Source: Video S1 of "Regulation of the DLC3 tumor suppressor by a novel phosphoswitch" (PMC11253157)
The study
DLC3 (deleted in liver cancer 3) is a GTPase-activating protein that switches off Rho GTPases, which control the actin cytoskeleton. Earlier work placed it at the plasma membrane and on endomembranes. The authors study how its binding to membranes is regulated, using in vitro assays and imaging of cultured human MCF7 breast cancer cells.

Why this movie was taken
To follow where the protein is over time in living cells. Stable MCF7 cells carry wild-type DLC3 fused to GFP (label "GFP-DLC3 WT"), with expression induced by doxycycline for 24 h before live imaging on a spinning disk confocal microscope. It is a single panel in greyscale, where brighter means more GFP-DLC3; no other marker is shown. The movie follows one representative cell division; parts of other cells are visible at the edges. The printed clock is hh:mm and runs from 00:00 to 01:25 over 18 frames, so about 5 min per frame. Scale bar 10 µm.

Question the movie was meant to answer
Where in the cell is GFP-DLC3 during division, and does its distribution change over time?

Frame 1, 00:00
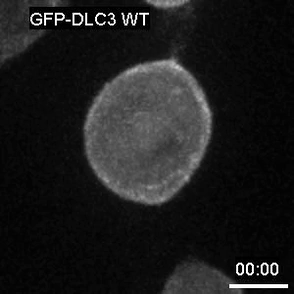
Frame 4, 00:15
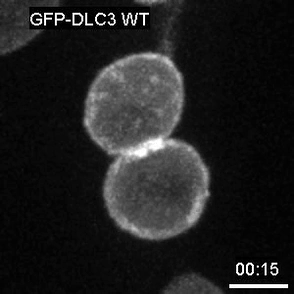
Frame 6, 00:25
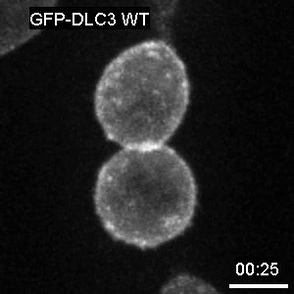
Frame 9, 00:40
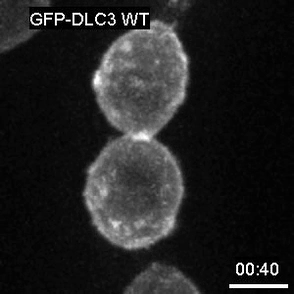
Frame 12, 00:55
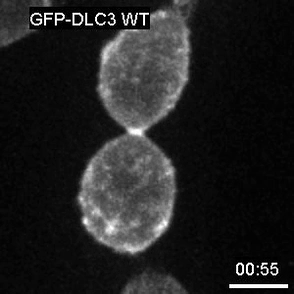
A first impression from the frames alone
DLC3, a Rho inactivator, concentrates at the furrow within 5 min, while the ring is still closing. Seen: at 00:00 DLC3 lines the cortex almost evenly. At 00:05 it forms intense foci on the division plane, which converge by 00:15. The pressed daughter cortices between and beyond the foci are dimmer, so stacked membrane alone is unlikely to explain the signal. Established: active RhoA drives ring assembly and contraction in animal cells. Inference: a Rho-inactivating protein arriving during contraction, rather than afterwards, suggests it shapes or turns over the Rho zone instead of simply ending it. The background names only plasma membrane and endomembranes as DLC3 sites.

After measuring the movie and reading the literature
Rho brake protein DLC3 marks the closing furrow
In the one filmed cell carrying normal DLC3, an over-produced protein that switches off the contraction signal Rho gathers in the pinching furrow while it is still closing, but none of four filmed cells carrying disabled versions clearly shows this.

DLC3 switches Rho off, and the authors place it at the midbody late in division. The tests that would settle an earlier role (membrane dye, more wild-type cells, endogenous DLC3, a Rho sensor in the same cell) cannot be run on these files. What follows is 1 of 1 wild-type cell.

Seen: at 00:00 the cortex is nearly even (peak median 122, p10-p90 107-154). At 00:05 two foci on the division plane clip the display. Their summed signal is about 2200-2500 above cytosol, against a median of 269 for single cortex and mostly 430-970 where the daughters press together beyond the inner focus. Doubled membrane falls short by 2.3-5x. The bright zone shortens from 10.4 to 3.0 µm between 00:05 and 00:25 and persists as the bridge spot. Cytosol is stable, so bleaching or rescaling is not the cause. A limit: signal also bridges the foci, so the view is tilted or thick and geometry adds something.

Against: 0 of 4 other DLC3 movies clearly repeat it, all GAP-dead. In S208/215A the ingressing furrow is 1.3x then 0.95x cytosol (polar 1.4-1.7x); at 00:40 one notch reaches 1.65x, no more than the pole, and the daughter contact brightens afterwards to 2.0-2.4x. ΔPBR has 1.2-1.3x at the furrow against 1.03x at the pole. K725E has 1.0-1.4x at furrow edges and 1.25-1.96x at the pole, with a midzone spot on the tubulin bundle at 1.7-2.3x. The active-Rho sensor gives about 12-13x at the furrow against 4x at the pole, so the measure can find enrichment. Wild-type and mutant movies differ in dyes, brightness and probably objective, so a GAP-dependent furrow step is only a possibility.

Untested: cause and function. The authors state that furrowing looks normal after DLC3 depletion, call a role at this stage unlikely, and find enlarged Rho zones at the midbody. The first reader's idea that DLC3 turns over the Rho zone during contraction therefore has evidence against it and none directly for it. The cell overexpresses DLC3, and wild-type overexpression raises multinucleation to about 20% in Fig. 4F. Early loading could simply deliver the later midbody pool (inference).

Fig. 4A prints this cell at 0:05 and 0:15, but the text says only 'toward the end of cytokinesis'. RhoGAPs at contracting furrows are known: RGA-3/4 in starfish and frog, GRAF in flies. What is left as new is DLC3 itself, in one cell: a new case of a known kind, pictured but undescribed and unreplicated.

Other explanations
1. Membrane geometry: pressed, folded or obliquely viewed furrow membrane. For: signal bridges the foci; in S208/215A the daughter contact reaches 2.0x cytosol at 00:45 and 2.4x at 00:55 (free cortex 1.6-1.9x) with no earlier furrow signal. Against: WT foci exceed double membrane 2.3-5x. About 25% as the whole explanation; it surely contributes.
2. WT-only or GAP-dependent loading (compatible with the main explanation, about 15%). For: 0 of 4 GAP-dead cells; WT but not K725E raises multinucleation (Fig. 4F). Against: those movies are dimmer, carry other dyes and probably a 40x objective; expression is not matched; the paper reports GAP-independent midbody localisation. Weak edge signals in the mutants also count against a clean absence: ΔPBR furrow 1.2-1.3x against pole 1.03x; K725E furrow 1.42x against pole 1.25x at 00:30.
3. Spindle-midzone binding. For: K725E shows a midzone spot (1.7-2.3x, 00:30-00:45) on the tubulin bundle. Against in WT: two separate foci, the upper one at the furrow notch. About 5%.
4. Bleaching, rescaling, splicing: rejected.

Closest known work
PMC11253157 (source, opened): same cell printed; midbody accumulation reported; furrow-stage accumulation not described, furrow role called unlikely.
PMC9206115 (opened, passages; nearest in kind): RhoGAP RGA-3/4 goes to equatorial cortex and furrow during cytokinesis in starfish and frog, WT and GAP-dead alike, as actin-dependent negative feedback on Rho. Same: a Rho-inactivating GAP at the contracting furrow. Differs: protein, organism, and its GAP-dead form also localises.
PMC8081525 (opened, passages): RhoGAP GRAF enriched at furrow tip and ring in Drosophila cellularisation; loss causes hyperconstriction.
PMC4552957 (abstract only): CYK-4/MgcRacGAP GAP activity promotes RhoA activation in cytokinesis.
PMC5854602 (abstract only): Drosophila DLC homologue Cv-c at basolateral membrane; no cytokinesis in the abstract.
Left as new: only that DLC3 itself is at the ingressing furrow, before the midbody stage, in one overexpressing cell. My searches found no text reporting this.

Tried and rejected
Outer-contour rim intensity split by concavity: WT ratios 0.95-1.10 because the contour does not reach the visible foci; it fails its positive control, so its negatives were not used. Replaced by cross-plane sums and boxed maxima with AHPH as positive control. Boxed maxima are hand-placed. Bleaching, rescaling and splicing rejected. S208/215D furrow judged by eye only because a neighbour overlaps it.

